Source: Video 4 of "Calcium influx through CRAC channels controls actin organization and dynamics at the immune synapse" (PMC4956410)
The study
The authors let human Jurkat T cells settle and spread on glass coated with anti-CD3 antibody, which stimulates the T cell receptor and makes the cell form a synapse-like contact. They film the contact to study calcium channels, the endoplasmic reticulum (ER) and the actin cytoskeleton there.

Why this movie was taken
It is part of the description of ER behaviour at the contact. A live Jurkat cell expresses ER-mCh (mCherry anchored in the ER membrane) and EB1-EGFP (EB1 binds the tips of growing microtubules). Left panel: ER-mCh. Middle: EB1-EGFP. Right: merge, ER green and EB1 red. TIRF microscopy shows only the region within about 200 nm of the coverslip. The view is a magnified boxed region of one cell. Images were taken every 5 s; 12 frames, with no clock printed. White scale bar (top right) 5 µm. A white arrow, not explained in the caption, is present in the merge panel of the first frame.

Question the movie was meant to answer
How do the ER and EB1 behave over time at the contact, and how, if at all, are their positions and movements related?

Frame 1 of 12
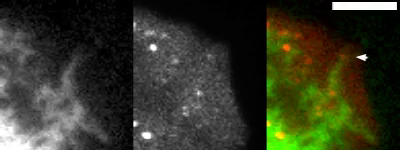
The edge of a Jurkat T cell is spread on anti-CD3, where T cell receptor stimulation makes a flattened, synapse-like contact. In T cells generally, receptor signalling empties the ER calcium store, and ER close to the plasma membrane lets its sensor STIM1 open Orai1 calcium channels. Where the ER reaches therefore matters for calcium entry. In other cells, ER tubules extend by motor-driven sliding along microtubules or by attachment to growing plus ends, where STIM1 can bind EB1. Retrograde actin flow at the margin could oppose that advance. The movie can test whether ER tips and EB1 travel together, though not which linker joins them.

At the start, the ER is densest toward the cell interior and thins into a network with two projections toward the periphery. Diffuse cytosolic EB1-EGFP fills the lamella to the cell margin, so the thin outer band has cytoplasm but little detectable ER near the coverslip. One projection, about 3 µm long, ends near a faint EB1 spot beside the arrow, possibly a growing plus end at the ER tip. Other weak spots overlie the network. The few very bright, round spots may be aggregates or vesicles rather than comets; motion must decide. One frame shows proximity, not coupling.

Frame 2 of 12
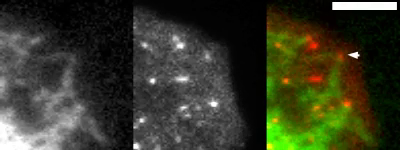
Microtubule plus ends appear to be growing through this part of the contact, and the ER is rearranging among them. EB1-EGFP now forms several brighter spots, including an elongated one about 1 µm long, the comet shape expected of a growing end. The very bright round spots have left their earlier positions, which makes stationary aggregates unlikely. One spot near the network may have moved about 1.4 µm toward the margin, roughly 0.3 µm/s and plausible for microtubule growth, but 5 s gaps make matching spots uncertain.

At the marked projection, EB1 has brightened at the ER tip with almost no net advance. This keeps tip attachment possible but does not show pulling. A thin ER strand now runs inward from that tip, making an arch; it may be a new tubule or one that entered the TIRF zone. Farther along the margin, another ER strand has become distinct, ending beside two EB1 spots. Other comets lack a matching ER tip, so microtubule growth need not carry ER with it.

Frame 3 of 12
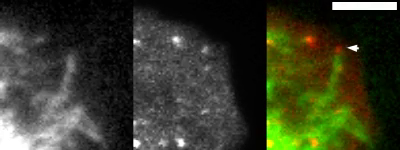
The marked ER tubule stays extended while the EB1 spot at its tip moves about 0.6 µm toward the margin, roughly 0.1 µm/s if it is the same spot. That is the slow end for a growing microtubule, perhaps because retrograde actin flow pushes it back. The ER tip itself advances little, but it still ends just behind EB1, and the tubule is now straighter and more distinct. This fits a tubule held at, or lying along, a growing microtubule, although tip pulling still needs ER and EB1 to advance together.

The inward strand of the arch is gone, so that link was transient or has left the TIRF zone. The elongated EB1 spot and several bright ones deeper in the lamella have also vanished, through catastrophe, pausing or leaving the TIRF zone; with only one sighting, calling the elongated spot a comet was premature. The second projection has become more distinct without a bright EB1 spot at its tip, so an ER extension can persist without one.

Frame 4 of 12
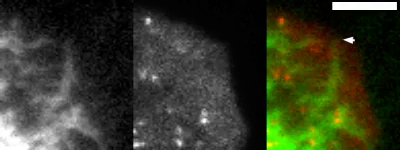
The marked ER tubule now reaches farther toward the margin: its faint tip has advanced roughly 1 µm in 5 s, about 0.2 µm/s, through and beyond the place where EB1 sat just ahead of it. This is the first clear sign of ER following an EB1-marked path, and the pace is plausible for microtubule-based extension. EB1 is no longer distinct at the tip, however, so the microtubule may have paused, begun to shrink or left the TIRF zone. The ER could have been carried by the growing end before EB1 was lost, or motors could have slid it along the microtubule. The dimmer tubule may be thinner or farther from the membrane.

A second candidate for tip attachment has appeared at the upper margin: a short new ER projection, absent 5 s ago, ends at a bright EB1 spot. Nearby, the ER strand that ended beside a bright EB1 spot is now continuous with the inner network, and that spot has faded to a diffuse patch. New paired EB1 spots overlie the base of the second projection, suggesting that plus ends also pass through established ER.

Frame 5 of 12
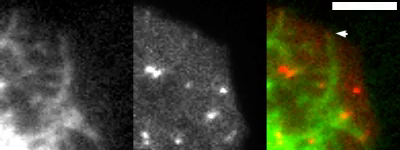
The marked ER tubule keeps extending: its tip has moved about 0.6 µm, roughly 0.1 µm/s, outward and partly sideways, slower than in the last interval. A faint EB1 spot lies at the tip again, so ER and a plus end have probably advanced together. This makes tip attachment more likely and suggests that the earlier loss of EB1 was dimming or a brief pause rather than lasting microtubule shrinkage. Motor-driven sliding is still possible, because the spot is barely above the cytosolic EB1.

The new projection at the upper margin behaves similarly. Its ER tip has advanced about 0.6 µm and still carries EB1, which has moved about as far but is now much dimmer, perhaps because the plus end is slowing at the cell edge.

Elsewhere the pairing is mixed. A short, elongated EB1 signal now sits at the end of the second projection, whose ER has hardly moved, so a plus end can reach an ER tip without immediately carrying it outward. A bright EB1 spot in the outer lamella has no detectable ER. The thin transverse strand has largely faded, so the network both extends and loses branches within 5 s.

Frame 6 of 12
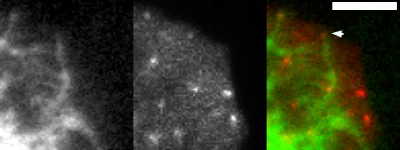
The marked ER tubule has stopped advancing, but its tip and the faint EB1 spot at it have both shifted sideways by about 0.3 to 0.4 µm along the margin. Moving together in a direction other than growth strengthens the case that ER and microtubule are physically associated. It does not isolate tip attachment, since a tubule bound along a bending microtubule, or both carried by the same cytoskeletal flow, would look similar. The plus end has probably slowed near the cell edge.

The projection at the upper margin has also stopped advancing and still carries EB1 at its end, so both EB1-tipped ER extensions have stalled near the margin. The transverse strand nearby is distinct again, so its earlier fading may have been a brief exit from the TIRF zone.

Most plus ends still lack an ER partner. Two bright EB1 spots lie at the outer edge beyond detectable ER, while another overlies the marked tubule's shaft. The second projection has lost its EB1 signal yet remains extended, so keeping it out does not require visible EB1.

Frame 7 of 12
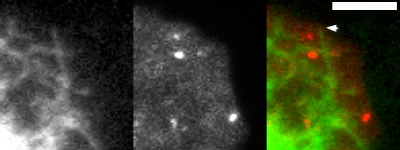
The marked ER tubule resumes its outward growth, so last interval's stop was a pause. Its thin, dim tip has moved roughly 0.6 µm, about 0.1 µm/s, and lies close to the cell margin while continuing its sideways drift. No EB1 spot stands out from the cytosolic signal at the tip, so this step gives no support for tip attachment: the plus end may be too dim to see, or the ER may be sliding along a microtubule that is already there.

The network is also branching. The transverse strand now meets the marked tubule's shaft, probably forming a three-way junction by membrane fusion, although crossing without fusion is possible. A short ER branch has appeared outside the shaft, pointing toward where an edge EB1 spot has vanished; it may follow a remaining microtubule or have entered the TIRF zone.

The projection at the upper margin has lost its EB1 spot and shortened by about 0.7 µm, as expected if its microtubule shrank or the ER let go of it. Bright new EB1 spots beside the marked tubule lack ER tips, while the lower edge spot has hardly moved, suggesting a stalled plus end or an aggregate.

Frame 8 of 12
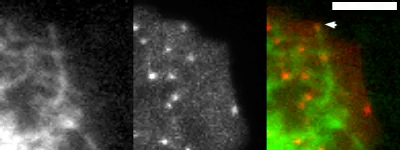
The marked ER tubule creeps on toward the margin, and its tip now carries a distinct EB1 spot. The tip has moved only about 0.3 to 0.4 µm, less than 0.1 µm/s, again outward with a sideways component, and nearly reaches the cell edge. This is the clearest tip pairing since the early frames and strengthens the case for attachment to a growing plus end. Still, the spot could instead be the bright one seen beside the tubule last frame, which would need about 0.9 µm of travel; in that case a second plus end has caught up with an ER tip already in place. A second EB1 spot sits on the shaft near the transverse strand, possibly another plus end following the same route.

Many more EB1 spots now overlie the inner network without obvious ER tips, so most plus ends appear to pass through established ER. The short outer branch has vanished, while the second projection stays extended without visible EB1. The lower edge spot has shifted about 0.6 µm along the margin and dimmed, making my stalled-end or aggregate reading less likely; it may be a plus end deflected along the edge.

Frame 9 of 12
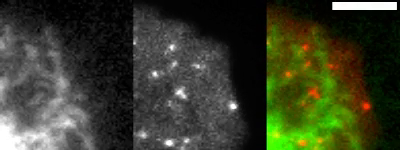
The marked ER tubule stops growing as its tip loses the EB1 spot: the tip shifts about 0.3 µm sideways and slightly inward, but the tubule keeps nearly its full length. Loss of EB1 together with the end of growth fits attachment to a growing plus end. The plus end may have paused or begun to shrink near the margin, or left the TIRF zone. Persistence of the tubule means that EB1 is not needed moment to moment to hold it out; binding along the remaining microtubule could do so.

Several inner EB1 spots have plausible outward shifts of 0.4 to 0.9 µm, about 0.1 to 0.2 µm/s, without carrying matching ER tips. A short, elongated EB1 signal lies just outside the shaft. The transverse strand has become patchy, but the bright ER node where it met the shaft remains, which favours a true junction over a chance crossing. Near the second projection's base, ER has formed a clearer curved strand with no EB1 spot on it, suggesting remodelling by another route. The persistent edge spot has brightened and moved only about 0.3 µm, leaving its identity open.

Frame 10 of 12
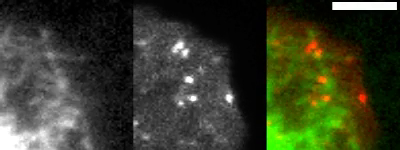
The network sends out a new, very thin ER tubule, branching sideways from the bright node on the marked tubule's shaft across the outer lamella. It reaches about 2.5 µm toward the margin, and a faint EB1 spot sits at its tip. If this is the short EB1 signal seen just outside the shaft last frame, the plus end moved about 1.5 µm, or 0.3 µm/s, a plausible growth rate, though a nearer weak spot is another possible match. This is a further candidate for tip attachment. The tubule's growth was not seen, so sliding along the microtubule or entry into the TIRF zone remains possible.

The marked tubule has not withdrawn. Its outer end is patchy, but the tip still lies near the margin and is brighter than before, while it drifts another 0.3 µm or so sideways. The shaft and node drift in the same general direction, toward the cell interior, which fits ER being carried by actin flow, though actin is not imaged here.

Brighter EB1 spots inside the network probably moved about 1 µm, again without clear ER tips. The edge spot slid roughly 0.8 µm along the margin, favouring a deflected plus end over a fixed aggregate. The curved ER strand near the second projection has broken into patches.

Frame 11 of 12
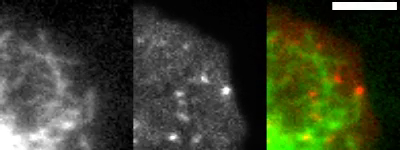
The ER now reaches the EB1 spot that has been travelling along the cell edge. A curved tubule about 2 µm long has appeared in the outer lamella, and its outer end lies at the bright EB1 spot, which moved roughly 0.6 µm along the margin (about 0.1 µm/s). The tubule lies roughly along the spot's recent path, slightly inside it, so ER has probably followed this microtubule. Yet EB1 travelled here for several frames without detectable ER, so the tubule more likely slid along the existing microtubule, caught up with its tip, or entered the TIRF zone than was pulled from the start.

The thin sideways tubule has lost its EB1 tip spot and is about 0.4 µm shorter, again pairing EB1 loss with the end of extension, but it is no fainter and has shifted slightly inward. The ER strand curving inward from its base has become more continuous. The marked tubule's outer end still stands near the margin without a clear EB1 spot, so it has outlasted its EB1 by several frames.

An EB1 spot just outside the network probably advanced 1.1 µm (about 0.2 µm/s) without a clear ER tip, while the bright inner cluster nearer the upper margin has largely vanished.

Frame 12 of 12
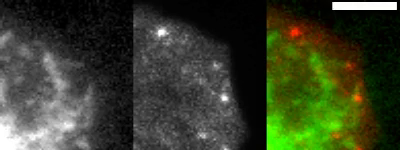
The marked tubule has abruptly lost its outer part: roughly the last 2 µm, which stood near the margin 5 s ago, is no longer visible, and the shaft now ends near the node. This is fast enough for recoil after the ER lets go of its microtubule or for withdrawal with a shrinking one, about 0.4 µm/s or more, although exit from the TIRF zone would look the same.

The thin sideways tubule does the opposite. It has lengthened by roughly 0.3 µm and again ends at a clear EB1 spot. That spot is probably the one outside the inner network, which advanced another 1.4 µm, or about 0.3 µm/s, similar to its previous pace and supporting steady microtubule growth. The plus end therefore seems to have arrived at an existing ER tip rather than drawn the tubule out from its base.

At the cell edge the ER tubule has extended about 0.4 µm, while the bright EB1 spot now lies about 0.6 µm back along the margin, over the tubule. A growing plus end should not reverse, so flow or microtubule bending may have carried it, or it is a vesicle or aggregate. Alternatively the spots are mismatched: a much fainter EB1 signal at the new ER tip could be the original plus end, which would keep tip attachment possible there.

A bright new EB1 spot near the upper margin lacks an ER tip, and several inner spots have vanished. Overall, ER sometimes follows EB1-marked paths, but most plus ends advance without it, and the linker remains untested.

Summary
In this region of a Jurkat contact, ER tubules extend, branch and withdraw beneath an edge that hardly moves, so protrusion is not carrying them outward. Microtubule plus ends, marked by EB1, pass through the same lamella, mostly without ER tips. At 0 s a marked tubule ended near a faint EB1 spot. EB1 moved ahead by 10 s and the ER followed by 15 s. By 30 s the tip had travelled about 2.5 µm, partly sideways, with a pause at 25 s. At 35 s it carried a distinct EB1 spot near the margin. By 40 s that spot was gone and growth had stopped, but the tubule held its reach until 50 s; its outer 2 µm or so then disappeared within 5 s, through retraction or exit from the TIRF zone. A projection at the upper margin appeared with EB1 at 15 s, advanced with it by 20 s and shortened at 30 s when EB1 was lost. A thin side tubule ended at EB1 at 45 s, lost it and shortened at 50 s, and was again longer and EB1-tipped at 55 s. Meanwhile the established network drifted inward: the ER node on the marked shaft moved about 1.2 µm in 25 s (0.05 µm/s), while the cell edge showed no net shift. In T cells generally, ER close to the membrane supports STIM1–Orai1 calcium entry; calcium was not measured here.

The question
The movie answers partly. ER tips and EB1 are sometimes coupled in position and movement. The marked tubule shows this best: ER entered the EB1-marked path (frames 3 to 4), both advanced (frame 5) and shifted sideways (frame 6), the tip carried EB1 (frame 8), and growth ended when EB1 disappeared (frame 9). The arrow follows this tip through frame 8 and is gone in frame 9, so the authors probably intended this example. The upper-margin projection (frames 4 to 7) is a second case, and the side tubule (frames 10 to 12) a weaker one, because its plus end may have arrived at an existing ER tip. Coupling is neither general nor required: only about one in eight clear EB1 sightings lay at an ER tip that could be followed, the marked tip also advanced without visible EB1 (frames 4 and 7), and ER extensions persist without it (frames 3, 6, 9 to 11). Dim signals and 5 s gaps leave tip attachment and sliding unresolved; with purified components, membrane tubes can do both, sliding along a microtubule and then slowing when they reach its growing end (PMC7090928).

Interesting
1. The marked tubule stays out for 10 to 15 s after its EB1 spot is lost, then loses its outer part within one 5 s interval. It may be held by the remaining microtubule shaft and then released or pulled back. In reconstituted systems such tubes retract when the microtubule depolymerizes or the membrane detaches (PMC7090928). Confidence is moderate, because it could have left the TIRF zone. Imaging tubulin with ER in both TIRF and deeper illumination would test this.

2. ER tips grow outward while the network behind them drifts inward, and part of the marked tip's sideways motion may be this same drift. Actin flow probably carries the ER and bends its microtubules; on anti-CD3, actin in the outer lamellipodium of Jurkat cells flows inward at 85 to 95 nm/s (PMC5778112), faster than the ER drift deeper in the contact here. Confidence in the drift is high, and in its cause moderate, since actin is not shown. Imaging F-actin and acutely slowing its flow would test it.

3. The bright edge spot travels along the margin and then seems to reverse as ER extends past it (frames 11 to 12). In another movie from this study EB1 spots also run parallel to the cell edge, which supports a deflected plus end. The reversal could be flow, an EB1-containing aggregate or a mismatch, since a faint EB1 signal lies at the advancing ER tip. Confidence in its identity is low. Faster imaging with labelled tubulin would distinguish these; perturbing STIM1–EB1 binding would separately test the linker at true ER tips.

